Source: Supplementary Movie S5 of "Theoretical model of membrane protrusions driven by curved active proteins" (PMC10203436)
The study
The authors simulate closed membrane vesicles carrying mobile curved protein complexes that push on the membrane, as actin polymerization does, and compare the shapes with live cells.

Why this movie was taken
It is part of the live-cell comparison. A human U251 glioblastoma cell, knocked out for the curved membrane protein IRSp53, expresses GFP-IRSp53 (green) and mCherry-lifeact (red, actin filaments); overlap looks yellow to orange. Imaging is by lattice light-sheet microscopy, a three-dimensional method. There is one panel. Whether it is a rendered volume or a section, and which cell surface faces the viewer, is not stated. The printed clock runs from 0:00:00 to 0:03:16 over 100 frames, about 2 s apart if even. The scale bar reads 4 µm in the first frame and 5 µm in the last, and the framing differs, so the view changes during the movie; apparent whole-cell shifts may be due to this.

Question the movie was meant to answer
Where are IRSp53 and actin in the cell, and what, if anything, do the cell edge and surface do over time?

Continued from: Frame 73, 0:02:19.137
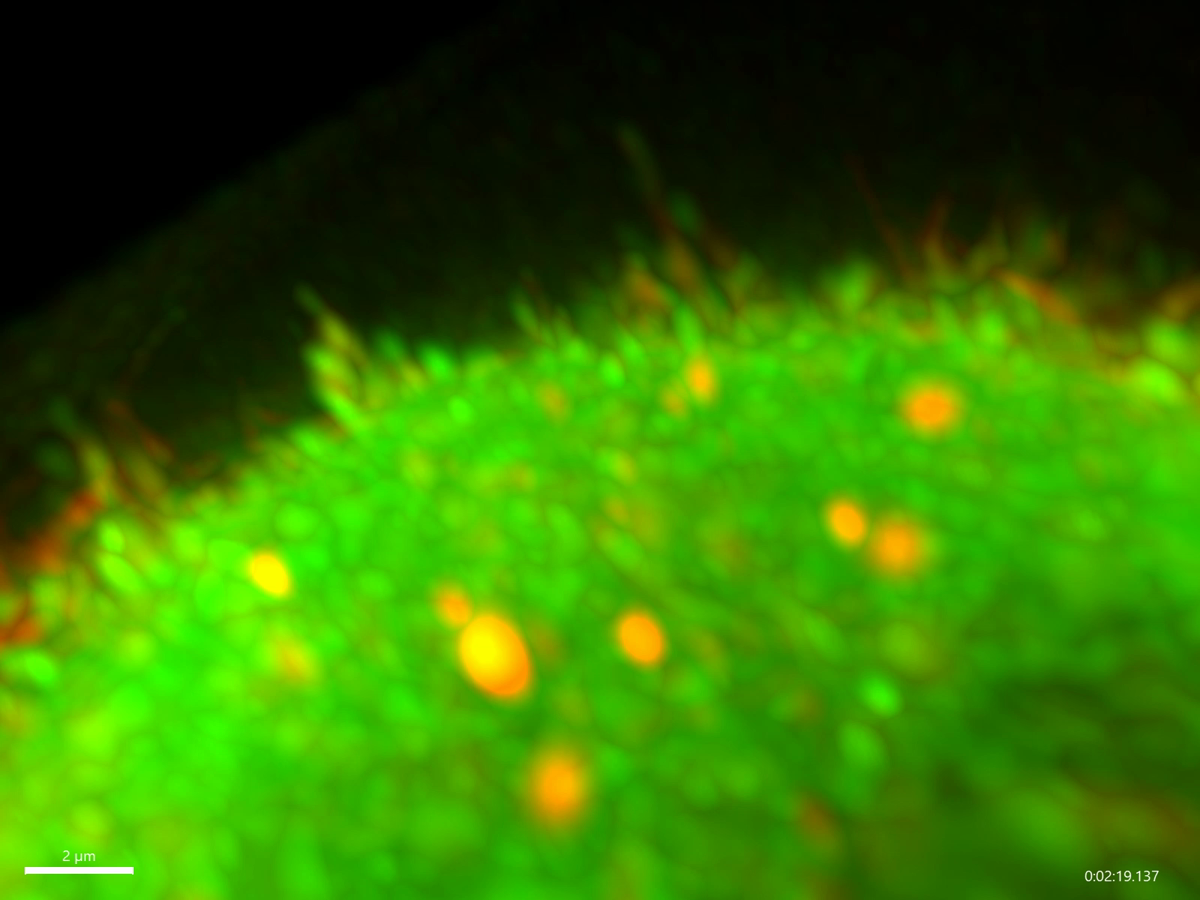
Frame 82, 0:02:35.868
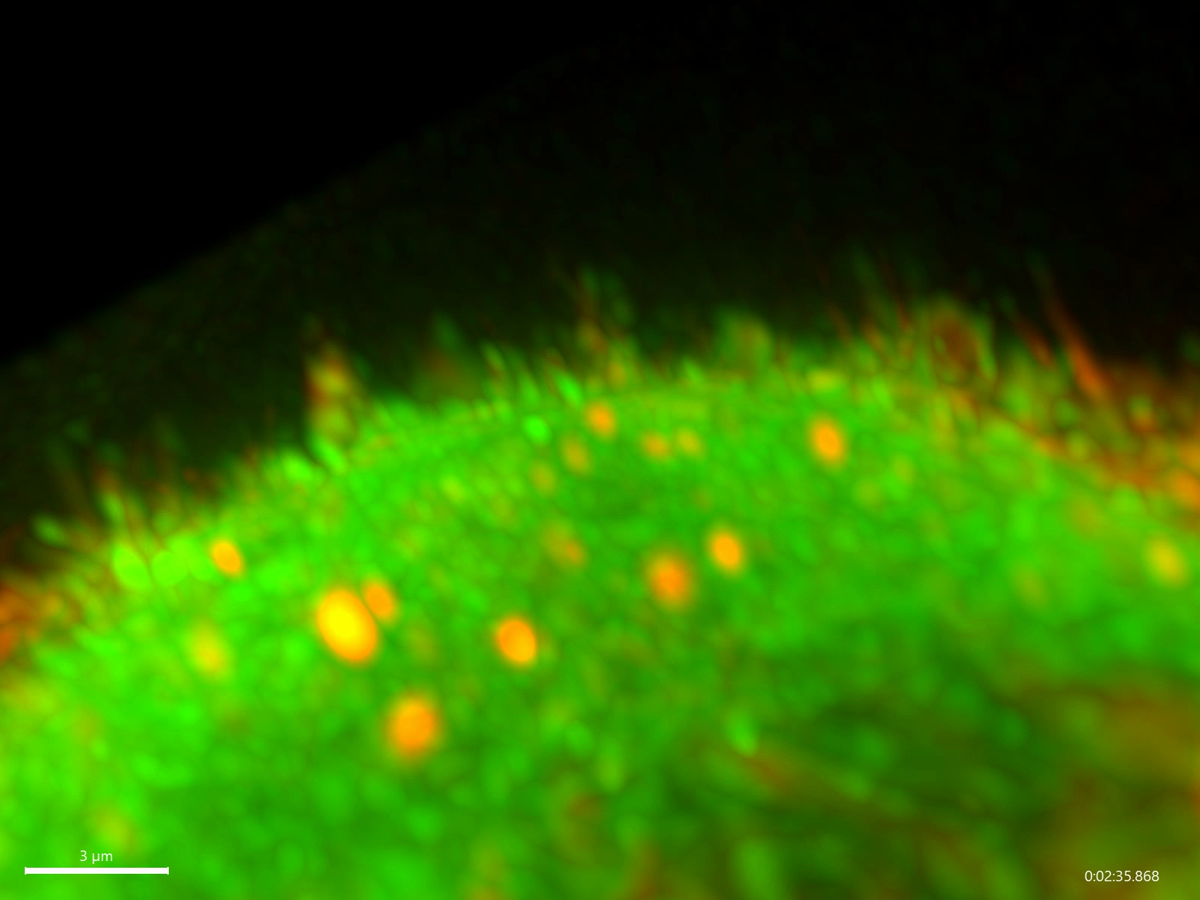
The cell keeps reshaping protrusions on its newly exposed surface, although the view is not still: the turn slows after about 2:25, and from about 2:29 the spacing of the vesicles shows it starting to reverse. The thin crest spike keeps a length of about 4 µm until 2:29, then dims and shortens to under 3 µm by 2:36, by retraction or by leaning away as the view swings back. On the side away from the flank, two IRSp53-bright ovals fade after 2:29, while a neighbouring actin-rich spike stands up and then leans toward the crest. Close by, a rounded protrusion nearly 2 µm across takes shape by about 2:31, actin-rich inside and edged by IRSp53. It could be a small curled ruffle, as expected if IRSp53 coats membrane pushed out by actin, or simply overlapping fingers. Near the flank, the finger cluster becomes one upright protrusion with more visible actin.

During the fast turn, a small vesicle crosses a blurrier one, and the largest vesicle's neighbour disappears and re-emerges on its other side. Both pairs stay distinct, which fits bodies at different depths and shows no fusion.

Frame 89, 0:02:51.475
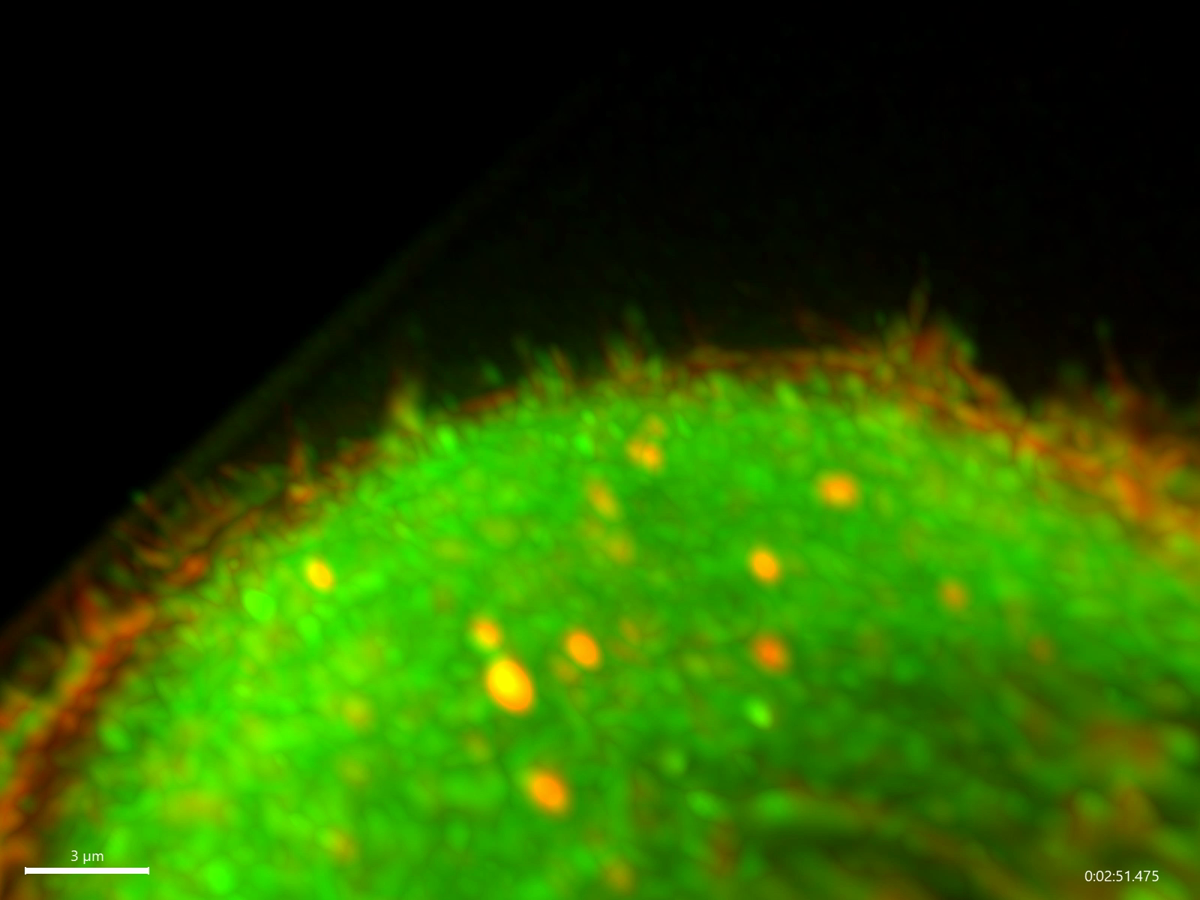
The cell's peripheral actin band survives the period when it was hidden. As the view turns back, the band returns first at the flank, from about 2:40, and then along the crest by 2:51, looking continuous and still poor in IRSp53. A rim uncovered this gradually confirms that its loss was occlusion rather than disassembly. The fringe beyond it at the flank has changed: short, splayed, actin-rich spikes with patchy IRSp53 now stand where the tall wall and knob were last seen. The cell has probably broken that wall down or folded it while the band persisted, but the different angle makes a match uncertain.

On the surface, IRSp53-bright ovals near the flank lose their visible shafts but at least one persists, as expected of fingers turning end-on. The upright protrusion tapers and shortens, and the rounded one becomes a ragged, actin-rich peak bearing a thin spike, perhaps a ruffle resolving into filopodia.

The largest vesicle's neighbour vanishes behind it near 2:40, then re-emerges, which again argues against fusion.

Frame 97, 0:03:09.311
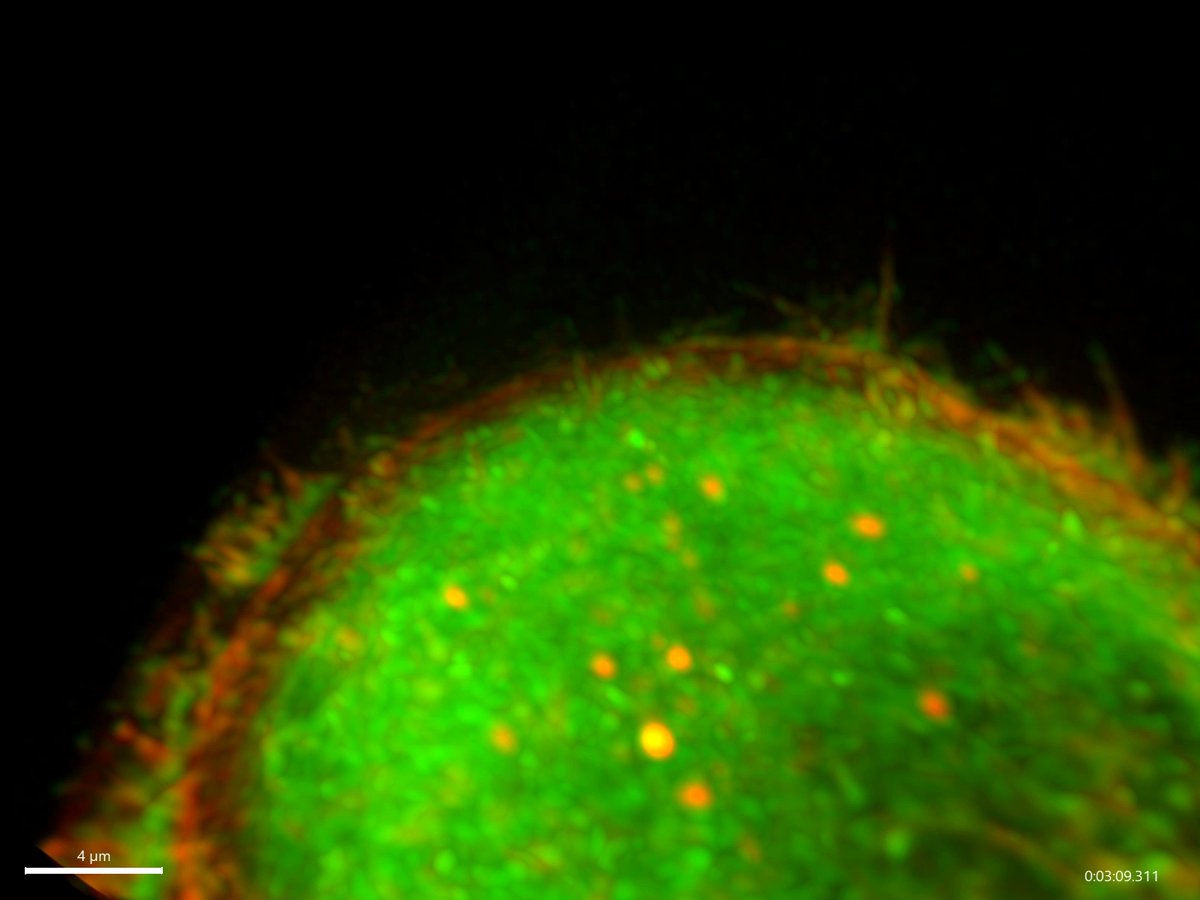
The cell keeps converting one kind of protrusion into another while the band, now fully uncovered, persists as several roughly parallel actin strands, as in a bundled cortex or arc. On the flank, actin-rich spikes stand out by about 3:00 like a comb on an IRSp53-rich strip beside the band, perhaps the base of a thin sheet. By 3:07–3:09 the comb is a shorter, rounded clump with more overlapping signals, which suggests its spikes are folding together, although the turning view foreshortens them. Farther along the flank from the crest, a short actin-rich spike keeps its blunt tip.

At the crest, the ragged peak gives way to one straight spike with mixed signals, going from roughly 1.5 to 3.5 µm. This fits a ruffle resolving into a filopodium, but turning into profile would also lengthen it.

Vesicles that looked elongated in one direction become rounder together, so directional blur probably also exaggerated the earlier lengthening of IRSp53 ovals into rods.

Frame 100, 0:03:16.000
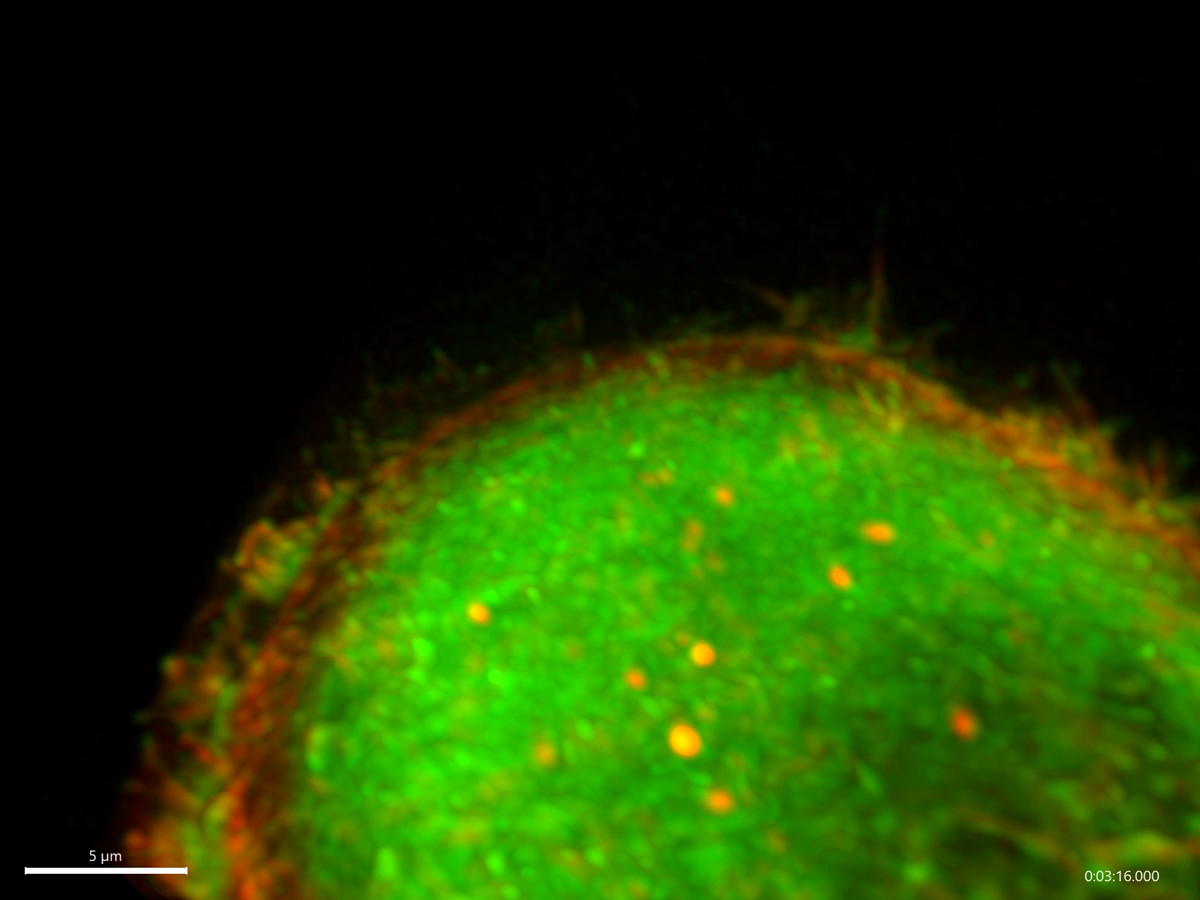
The cell curls the flank comb into a small rounded ruffle while the actin band behind it persists. Between 3:09 and 3:16 the comb's bent, actin-rich ribs draw together beneath an arched rim, leaving a cup-like fold about 2 µm across with IRSp53 in its interior and on its band-facing side. This supports the earlier folding reading, although the view is still turning. The earlier flank loop reopened, and no vesicle pinches off here, so I would not call this macropinocytosis.

Farther along the flank from the crest, the blunt actin-rich spike becomes hard to tell from splayed neighbours. At the crest, the straight spike stays close to 4 µm, so its extension has paused or its earlier lengthening was partly the turn. On the other side of the crest, a long spike dims and shortens after 3:13, by retraction or by leaning away.

Overall, actin and IRSp53 meet at changing folds and fingers but overlap only partly, which is compatible with curvature–actin feedback without demonstrating it.

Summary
The cell pushes its plasma membrane out with polymerizing actin, and IRSp53, which from other work binds outward-bulging membrane and recruits actin regulators [PMC6351565], marks many of the resulting folds and fingers. A broad peripheral actin band, probably a thin lamella that looks poor in IRSp53, persists throughout, while the protrusions beyond it change within seconds. A long flank spike collapsed between 0:04 and 0:08, and near the cut-off corner spikes gave way to ruffle-like sheets from about 0:12. On the flank, a faint sheet filled with actin into a ruffle-like wall from about 0:37, curled into a near-closed loop by 1:20 as a new veil fanned out beyond it, opened into a lattice by 1:46 and gathered part of its actin into a dense knob by 2:07. The view then turned strongly until about 2:29 and back, revealing short IRSp53-rich fingers over the surface and hiding the band, which reappeared from about 2:40. A flank comb of spikes curled into a cup-like fold by 3:16. This fits rapid actin turnover on a steadier support. Because the view turns, lengths and some apparent growth are uncertain.

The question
The movie answers partly. IRSp53 is grainy over the cell body, lines parts of ruffles, marks some spike tips (0:27, 0:54) and coats short surface fingers (2:13, 2:36). Lifeact is strongest in the peripheral band, in spike shafts and along ruffle rims. The two overlap in many protrusions, but IRSp53 often lies on the band-facing side or at bases while actin dominates the outer rim (0:54, 2:07). The edge converts spikes and sheets into each other and folds them, best seen at the flank between 0:37 and 1:46, where both signals rise together as the wall forms. Surface fingers also seem to change, but the turning view weakens this. The frames do not show whether IRSp53 arrives before actin, so curvature–actin feedback remains untested.

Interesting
First, the flank ruffle curled almost shut and reopened without a visible vesicle (1:06–1:46), and another fold formed at 3:16. These could be failed macropinocytic cups or ordinary ruffle folding. In macrophages with PI3-kinase inhibited, ruffles still curl into closed-looking shapes but fall back without sealing [PMC8355319]. I am fairly sure of the first curling, less of the second. Fluid-phase dextran, with and without PI3-kinase inhibition, imaged from a fixed view would test this.

Second, many surface fingers are rich in IRSp53 with little visible lifeact (2:12–2:36), whereas surface ridges and fingers in a companion movie often carry both. IRSp53 might hold curved membrane over sparse actin, or outlast it. I am moderately sure, since cell-body signal could mask actin. Single-plane ratio imaging, a membrane marker and an I-BAR mutant would help.

Third, round bodies up to about 1 µm across carry both signals throughout. They could be endosomes, possibly actin-coated, or autofluorescent or tag-accumulating lysosomes. Some truly travel, with steps of about 0.7 µm in 2 s (0:49), while meetings during the strong turn mostly reflect depth; none shows fusion. Their presence is certain, their identity is not. Unlabelled cells, LysoTracker and Rab markers would distinguish these.

